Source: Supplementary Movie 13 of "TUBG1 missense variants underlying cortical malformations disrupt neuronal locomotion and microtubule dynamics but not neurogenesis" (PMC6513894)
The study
The authors ask how TUBG1 missense variants found in people with malformations of the cerebral cortex act, using mouse embryo brains, a knock-in mouse, cell lines and skin fibroblasts grown from affected subjects and from unrelated controls.

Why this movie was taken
It is one of three control movies (Control 3) in a set of live recordings of fibroblasts; the others in the set show cells from subjects carrying a TUBG1 variant. Cultured human fibroblasts from an unrelated control were transfected with EB3-GFP, a fluorescent protein that binds the plus ends of microtubules and appears as small bright comets. Single panel, one channel in greyscale, spinning-disk confocal microscope, 60x objective, 37 °C. The recording is stated to last 2 min. The frame interval is uncertain: the movie legend says 500 ms, the methods say 200 ms, and the file has 601 frames with about 301 distinct. No clock or scale bar is visible in the two frames seen.

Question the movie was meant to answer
How do EB3-GFP comets behave over time in a control fibroblast, as a reference for comparison with the other fibroblasts?

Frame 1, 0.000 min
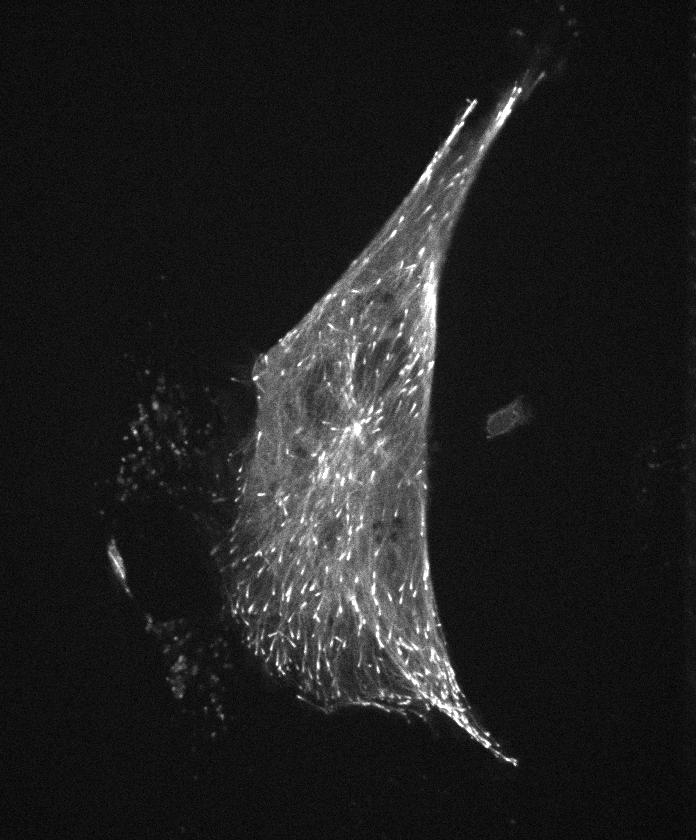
This control fibroblast is in interphase, and it is growing microtubules throughout its cytoplasm. γ-Tubulin, the product of TUBG1, works in ring complexes that template new microtubules, mainly at the centrosome. The minus ends usually stay near their nucleation site while the plus ends add GTP-tubulin and explore the cell. EB3 recognises the fresh cap, where the GTP has not yet been fully processed, and leaves as the lattice matures. Each EB3-GFP comet therefore marks a growing end; pausing or shrinking microtubules lose theirs.

One bright focus, almost certainly the centrosome, has comets radiating from it. The nucleus is not outlined sharply: a broad, comet-poor area along the concave margin is the likelier site, and the small dim oval beside the focus is probably a bulky organelle. Many more comets fill the broad end of the cell and line up along its tapered extensions, so the array is radial at its centre and bent to the cell's long axis further out. Faint filaments behind the comets suggest some EB3-GFP also binds older lattice, as happens when it is overexpressed, over a diffuse soluble pool.

A still cannot give speed or lifetime. The recording will follow how often comets emerge, how fast and straight they travel, and where they vanish, setting a reference for cells carrying variants, in which nucleation or plus-end dynamics might be altered.

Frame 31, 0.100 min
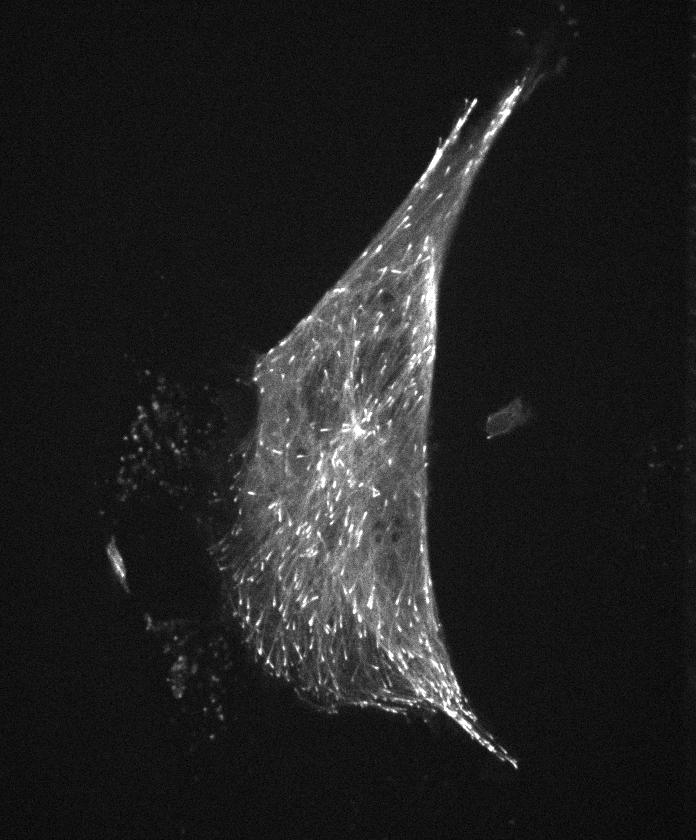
The fibroblast keeps its array in steady turnover: individual plus ends advance and are replaced while the overall pattern holds. The cell outline and the presumed centrosome stay nearly put, while the comets around them advance by only about one or two comet lengths in these 6 seconds, so most are the same growth episodes continuing. Fresh comets keep surrounding the centrosome, consistent with γ-tubulin complexes seeding new microtubules there, although EB3 also returns when an old microtubule resumes growth nearby.

In the broad end, most comets have blunt, bright heads toward the margin and tails fading inward, as expected for outward growth with EB3 leaving the ageing lattice behind. A few run across this flow. Comets still crowd the margin without visibly accumulating, so those reaching it probably stall or shrink and lose EB3, though leaving the focal plane would look the same. The tapered extensions keep their aligned comets.

Comet abundance stays constant, suggesting starts and stops balance. Without a scale, and with the frame interval uncertain, speed cannot be given in absolute units.

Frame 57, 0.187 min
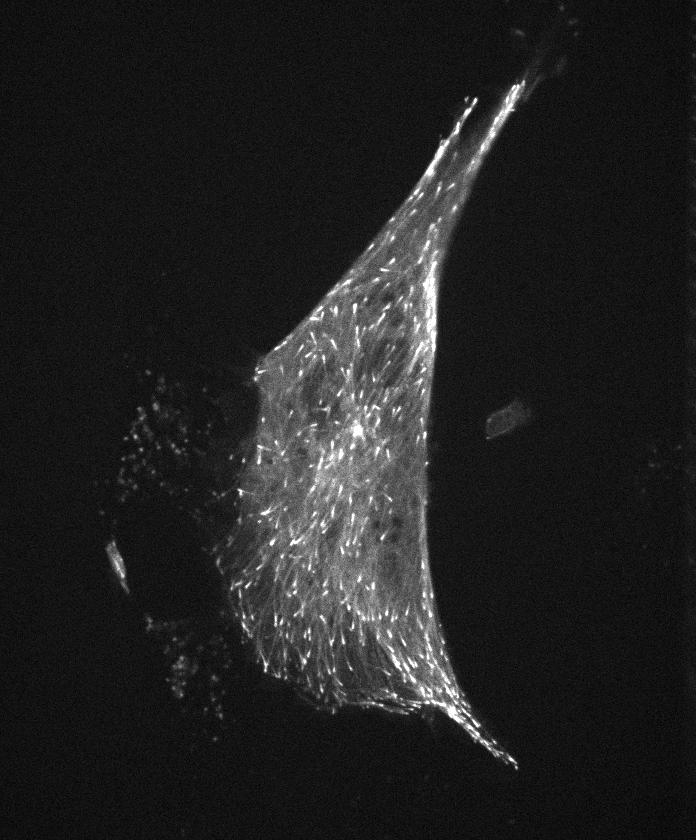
Plus ends keep growing for several seconds along curved, confined tracks, so this interval shows growth persistence as well as turnover. One comet running across the main flow on the broad side of the cell advances steadily to the margin. Others bend: one in the cell interior follows a hooked path, and one that reaches the notched margin turns sharply along it. Microtubules are stiff, so such bending probably reflects deflection by the cortex, organelles, actin or other microtubules, or forces from motors, rather than a change in growth itself.

The bright focus stays fixed while the comets around it are exchanged: the short ones on one side fade and others take up new positions, which strengthens its identification as the centrosome. Below it, a dense stream of comets spreads toward the broad margin, still mostly pointing outward. A few faint comets lie in a dim rim just outside the bright cell body on this side, probably a thin lamella, so the edge of the bright body is not the limit of growth there. Comets in the tapered extensions keep sliding along the same narrow tracks, likely bundles that guide new growth. Overall density shows no clear trend.

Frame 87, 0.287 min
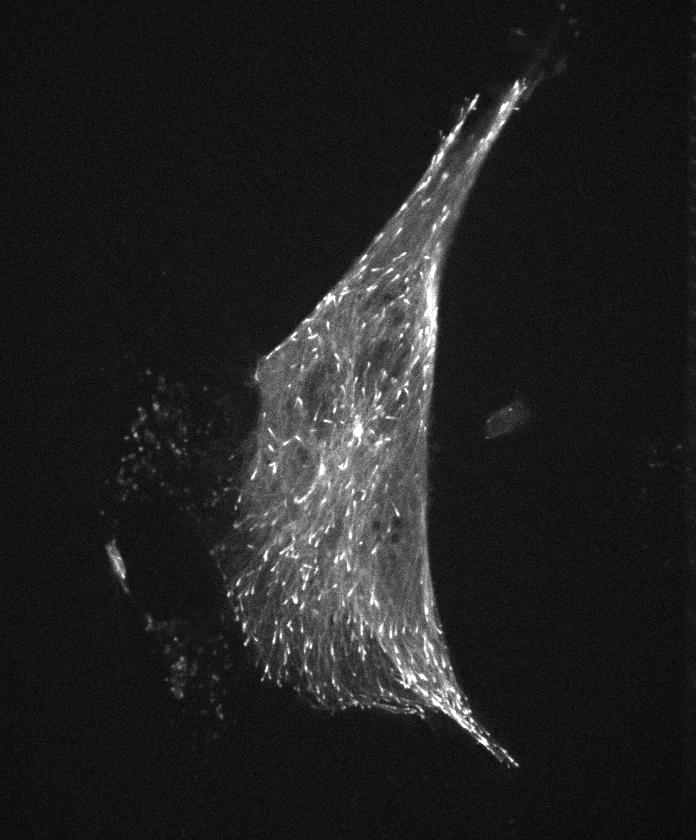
Growing plus ends now show how the cell's geometry limits them. The comet that had reached the broad side's margin stays at the edge for a second or two, dims and is gone by the end. This fits a microtubule that stops growing at the cortex and loses its EB3, as compression against a barrier hastens the switch to shrinkage in vitro (PMC6035287), although tilting out of focus remains possible.

A smooth, comet-poor area below and to one side of the centrosome is probably the nucleus. It contains a few darker spots, which could be nucleoli, but similar round spots lie in the cytoplasm on the notched side, so they may equally be vesicles or droplets and do not settle the identification. Comets keep appearing in a row along its far edge while individual members change. Microtubules probably pass over or under the nucleus, partly out of focus, and return to the focal plane there; local nucleation at the nuclear surface is less likely but not excluded.

The centrosome keeps its surrounding comets, and overall density shows no clear trend, so starts and stops still appear balanced.

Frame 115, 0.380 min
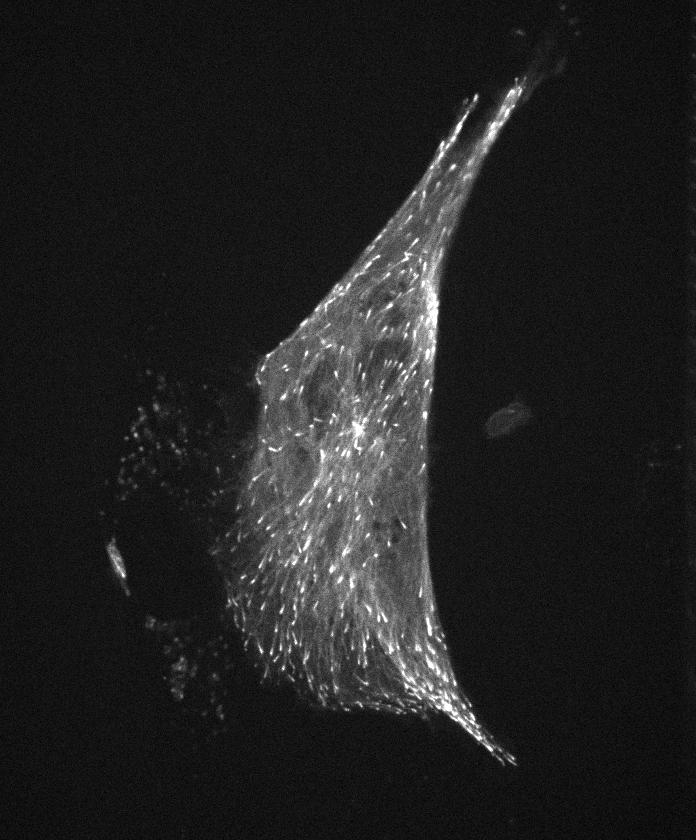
Growing plus ends now appear over the presumed nucleus itself, suggesting how microtubules get past it. A few comets lie beside its dark spots and shift toward the broad end over several seconds. In an intact interphase nucleus, cytoplasmic microtubules are excluded, so these are probably growing just above or below it, close enough to share the focal plane. This favours passage across the nucleus as the source of the comets at its far edge, without ruling out some local nucleation. Other comets run along the cell's concave margin, a second route around it.

On the opposite side, EB3 marks a curved path that skirts a smooth, comet-poor patch. Its bright outer hook fades within about 2 seconds, so that growth episode probably ended, although EB3 loss alone cannot separate pausing from shrinkage. The path itself is not lost: within a few seconds other comets line up along the same curve and run outward. Successive ends therefore probably follow a shared track, perhaps older microtubules bent around an organelle.

The centrosome stays fixed and keeps a changing star of comets around it, consistent with continued nucleation there. The outward stream and overall density are otherwise unchanged.

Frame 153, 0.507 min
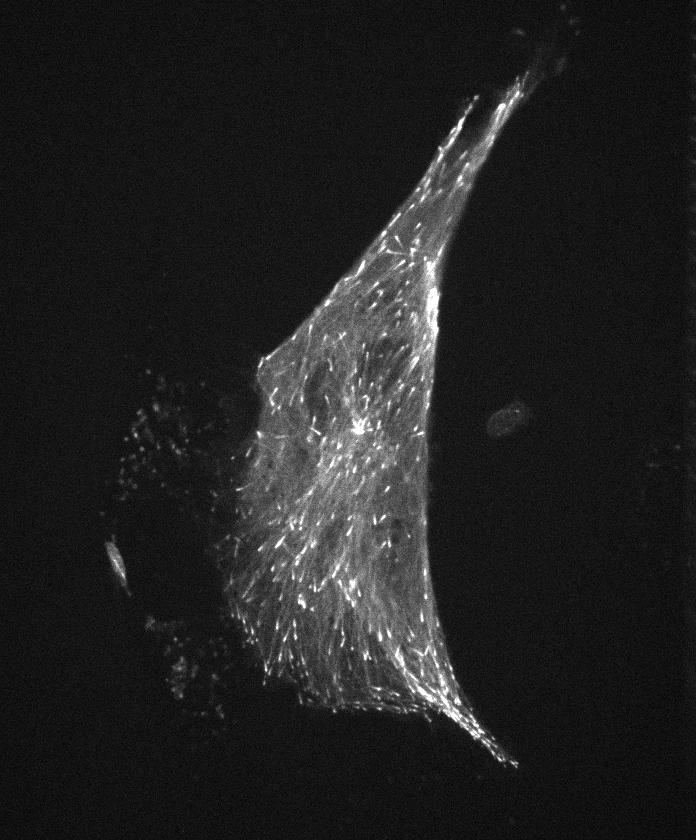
Growing plus ends keep turning over across the fibroblast, and this interval shows departures from its outward, long-axis flow. At the notched margin two ends already near the edge complete their approach at about 0.43 min. One dims over the next 2 or 3 seconds, while the other holds at the edge for 4 to 5 seconds, still bright at the end. Unlike the earlier comet that dimmed at the edge, this end keeps EB3, so it may be growing very slowly or bending along the cortex. Between this margin and the centrosome, one comet creeps toward the centrosome instead of away from it, so not every plus end near the focus starts there. Near the base of the long extension, several comets also run crosswise.

Two compact comet clusters form in the broad end and barely shift over the last few seconds. Crossing or bundled ends that meet an obstacle could produce them. Local rescue or non-centrosomal nucleation could too, but no clear star of comets leaves either site, so they are weak evidence for new nucleation.

The centrosome stays fixed with short comets around it, and comets still pass over the presumed nucleus. Overall density shows no clear trend.

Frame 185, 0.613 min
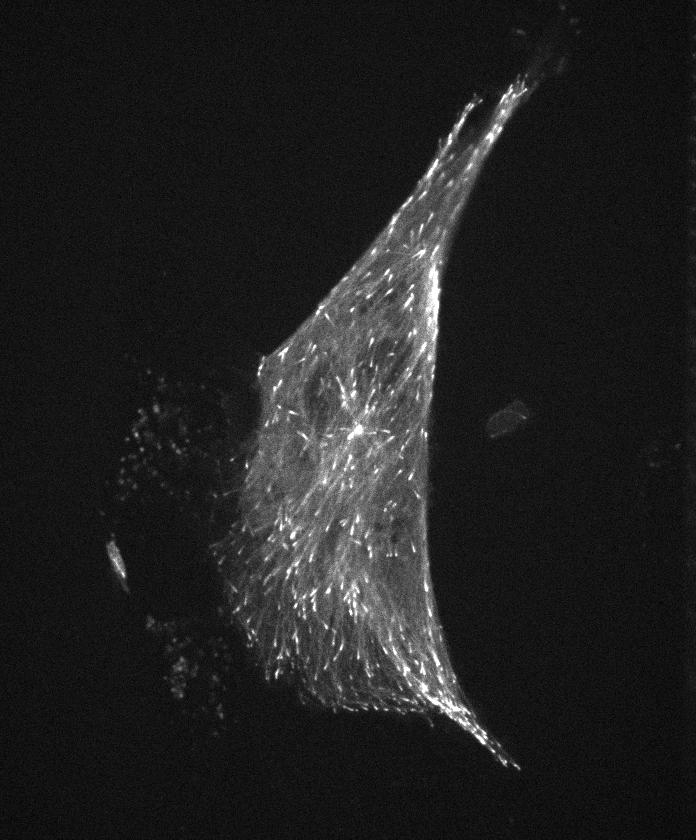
The centrosome gives its clearest display so far of sending out growing microtubules. Comets first crowd its focus, short ones then show on either side, and over the last 2 to 3 seconds a fan of comets toward the long extension separates from it, leaving a compact spot. This outward order supports γ-tubulin-dependent nucleation there better than a static star did, although some comets could be rescued older microtubules. Starts are probably random in time, so a brief fan need not mean a regulated burst.

The comet held at the notched margin fades within about 2 seconds, leaving a faint streak inward, so its EB3 retention was only a delay before growth stopped or the end left focus.

In the broad end, one earlier cluster persists as a loose fan pointing outward, and another compact cluster appears nearer the side margin, then loosens. Local nucleation is possible, but converging tracks explain both equally well. Overall comet density stays similar.

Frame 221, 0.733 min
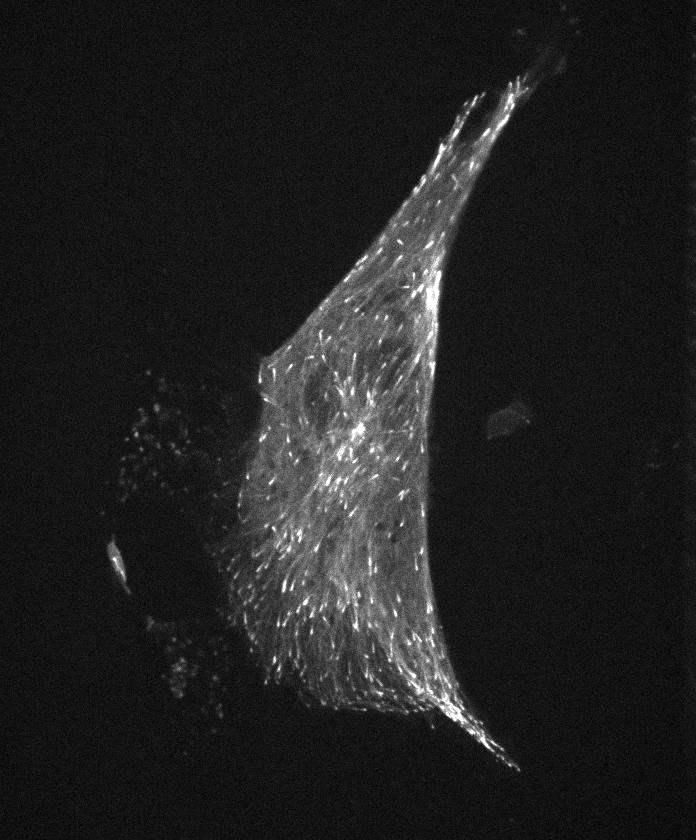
The centrosome's output of growing plus ends now shows most clearly toward the broad end. Over the first few seconds comets line up just below the bright focus and the focus stretches that way. By the end a dense group has separated from it and points outward. After the earlier fan toward the long extension, this suggests starts vary in direction from moment to moment, probably because individual γ-tubulin complexes fire at random. Rescued microtubules passing the centrosome could add to the group.

A second plus end runs to the notched margin, trailing a faint streak, and reaches it at the end still carrying EB3. It moves about one and a half times as fast as the typical comet here, so growth speed differs between ends in the same cytoplasm. It arrives several comet lengths from where the earlier ends stopped, so it gives no sign of sharing their route.

In the broad end, the central cluster has largely dispersed, as expected of converging tracks, while the patch nearer the side margin persists as its comets are exchanged. That fits a crossing point or local rescue, and still does not establish non-centrosomal nucleation. Overall density shows no clear trend.

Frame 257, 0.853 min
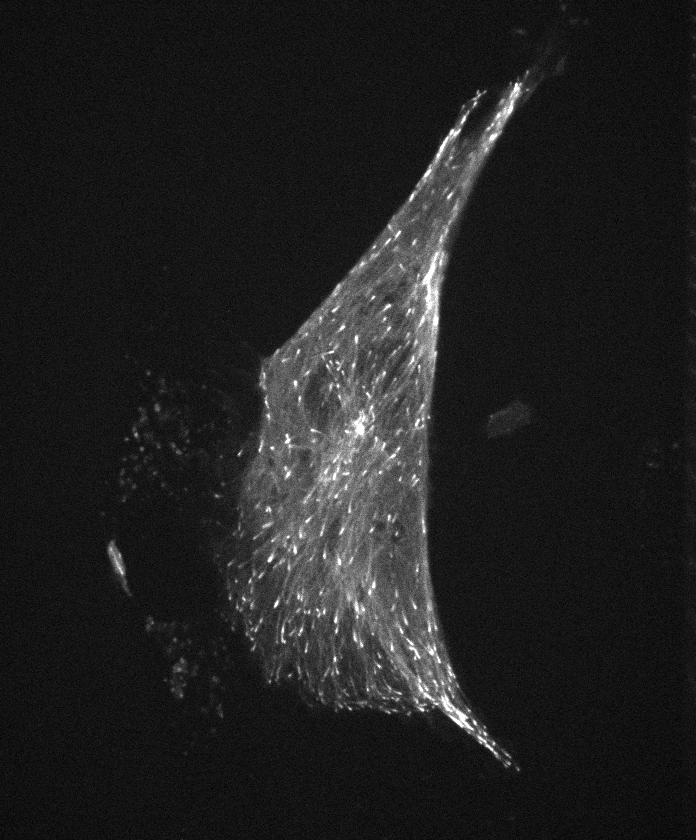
The group of plus ends that left the centrosome for the broad end keeps growing outward and spreads into the general stream. Over the first 3 seconds or so its comets separate, and the focus is again a compact bright spot. By the end short comets show on several sides of it, including toward the long extension, so new growth has resumed without one favoured direction. This supports starts scattered in time and direction, although rescued microtubules could contribute.

The plus end at the notched margin loses its EB3 within 2 to 3 seconds, like the one before it, so arrival there again probably ended growth. The patch near the side margin also breaks up and its comets move outward, which favours converging tracks over a lasting nucleation site.

Between the centrosome and that side, a few comets turn crosswise toward the margin, and others gather around the upper edge of the dim oval, probably a bulky organelle that deflects microtubules. Overall density shows no clear trend.

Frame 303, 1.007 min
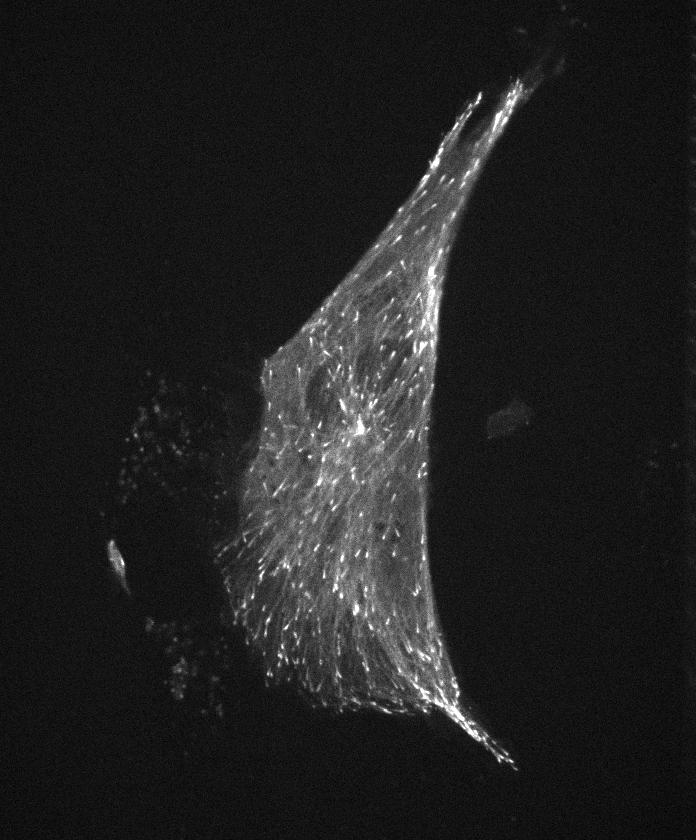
The centrosome again swings its output, this time mainly toward the long extension and the dim oval beside it. Its focus is swollen with comets for the first few seconds. Short comets then fan out on that side, and by the end a pair has pulled clear of a compact spot while the zone just toward the broad end has thinned. Coming after the earlier broad-end group, this strengthens the case for starts that vary in direction, although rescued microtubules could still contribute.

At the side margin of the broad end, several plus ends again grow past the bright cell body into the dim rim, trailing faint streaks. Ends have entered this rim since the first seconds and reach no further now, so it is probably a thin lamella with a stable limit. The corner beside the notched margin behaves differently: its edge has drawn inward by roughly 5% of the cell's width there since the start, slowly and steadily. Local contraction or loosening adhesion could pull it in, but neither is reported here.

A small star of comets forms at the dim oval's upper edge, then loosens, fitting deflected, crossing tracks better than lasting nucleation. Overall density shows no clear trend.

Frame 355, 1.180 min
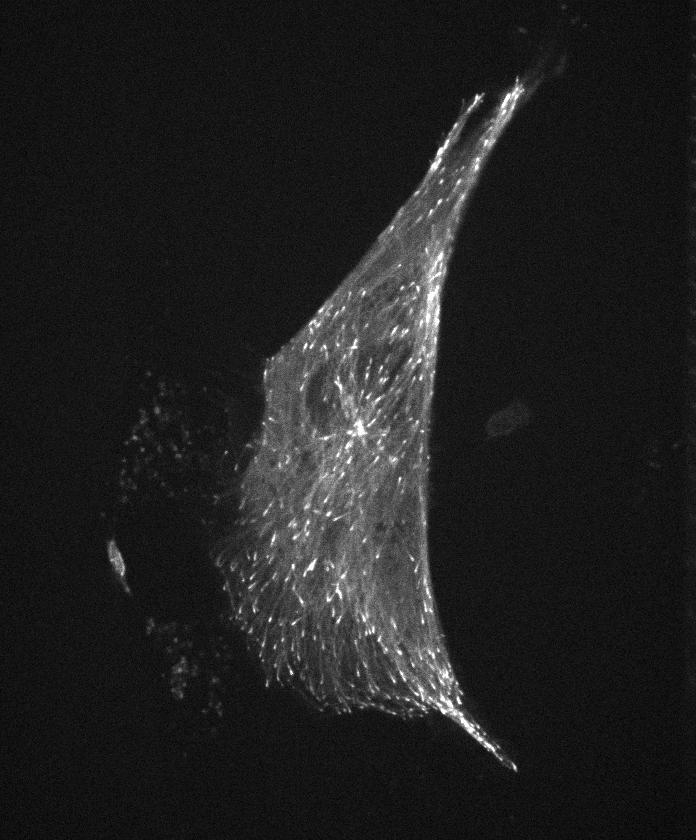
The centrosome sends out its most evenly spread set of growing plus ends so far. Its focus first fills with comets on several sides, including a crosswise pair of rows, one toward each lateral margin. Over the last 4 to 5 seconds comets on the long-extension side separate into a regularly spaced fan that widens outward, while short ones remain at the focus. Because the fan diverges from one fixed point, it supports γ-tubulin-dependent nucleation better than converging tracks would, although rescues near the focus remain possible. Short trails lingering beside the dim oval suggest several plus ends follow its curved edge.

Toward the notched side, a few comet-like spots appear just outside the bright cell body. They may be plus ends entering a thin, dim lamella, as seen at the side margin, but puncta from a neighbouring cell could mimic them.

The few comets over the presumed nucleus have mostly gone by the end, without obvious replacement. Small clusters reappear in the broad end, and overall density shows no clear trend.

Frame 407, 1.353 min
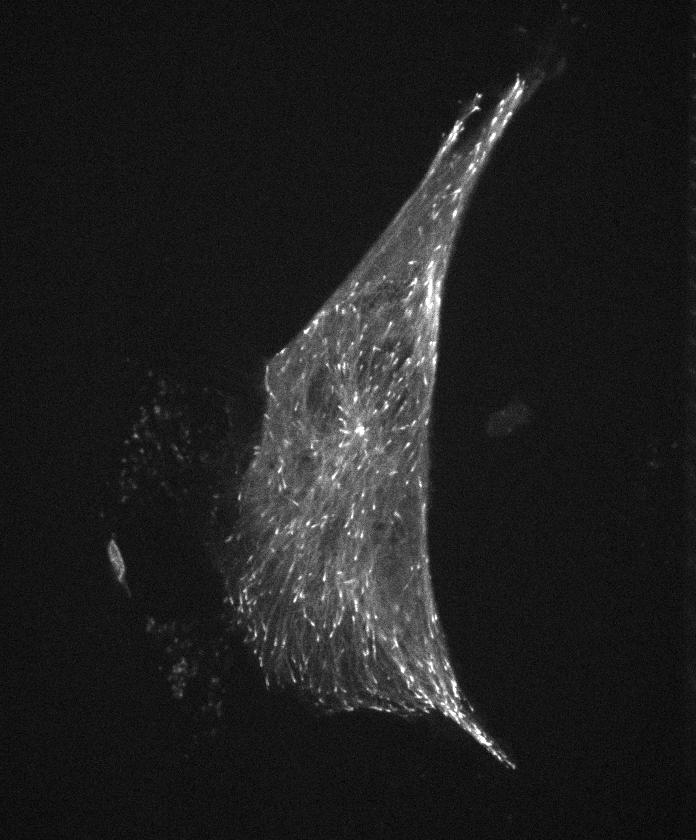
The centrosome keeps supplying growing plus ends in all directions. Comets stay packed against its focus for the first half of the interval, then separate, leaving a compact spot ringed by short, outward-pointing comets. The trails beside the dim oval give way to discrete comets on similar paths, so those microtubules grew on rather than stopping there.

In the broad end, one short crosswise EB3 patch holds nearly the same position for about 8 seconds while neighbours stream past. An end slowed by an obstacle, or several ends meeting at a crossing, would explain it; no star of comets leaves it to suggest nucleation.

The puncta just outside the notched margin largely disappear, and the farthest comets in the side rim fade, while the neighbouring patches of puncta stay in place. That favours short-lived plus ends in a thin lamella over neighbouring-cell puncta. A few comets still cross the presumed nucleus, and overall density shows no clear trend.

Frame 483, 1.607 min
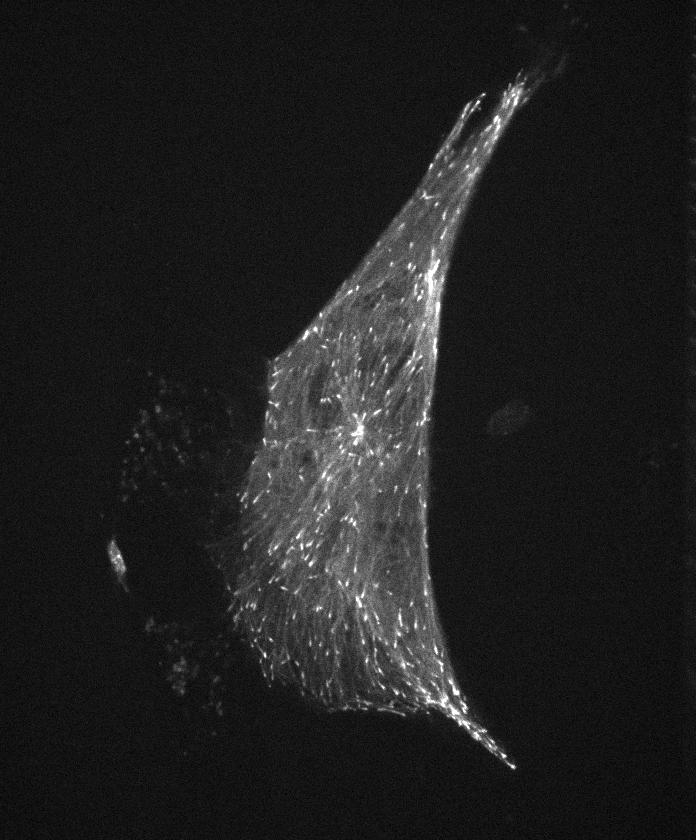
The centrosome keeps supplying plus ends, most heavily toward the broad end, while a smaller output reaches sideways across the cell's long axis. Short comets ring the focus early on, then it swells and stretches along the cell axis as plus ends crowd it. From midway, comets also appear in a crosswise row toward the notched margin, the leading one getting about halfway there. By the end a faint streak follows this row, with other comets near the edge. This probably reveals older lattice weakly decorated by EB3-GFP along a lateral track. It lies on the route of the first ends seen to stop at this margin, not on that of the faster one that came later, and rescued microtubules could be using it too.

The crosswise patch in the broad end breaks up, as expected of slowed or crossing ends rather than a nucleation site. Nearby, a band of nearly parallel comets keeps pointing outward, and faint streaks again enter the dim side rim, supporting a thin lamella there. Few comets lie over the presumed nucleus by the end. Overall density shows no clear trend, so starts and stops still appear balanced.

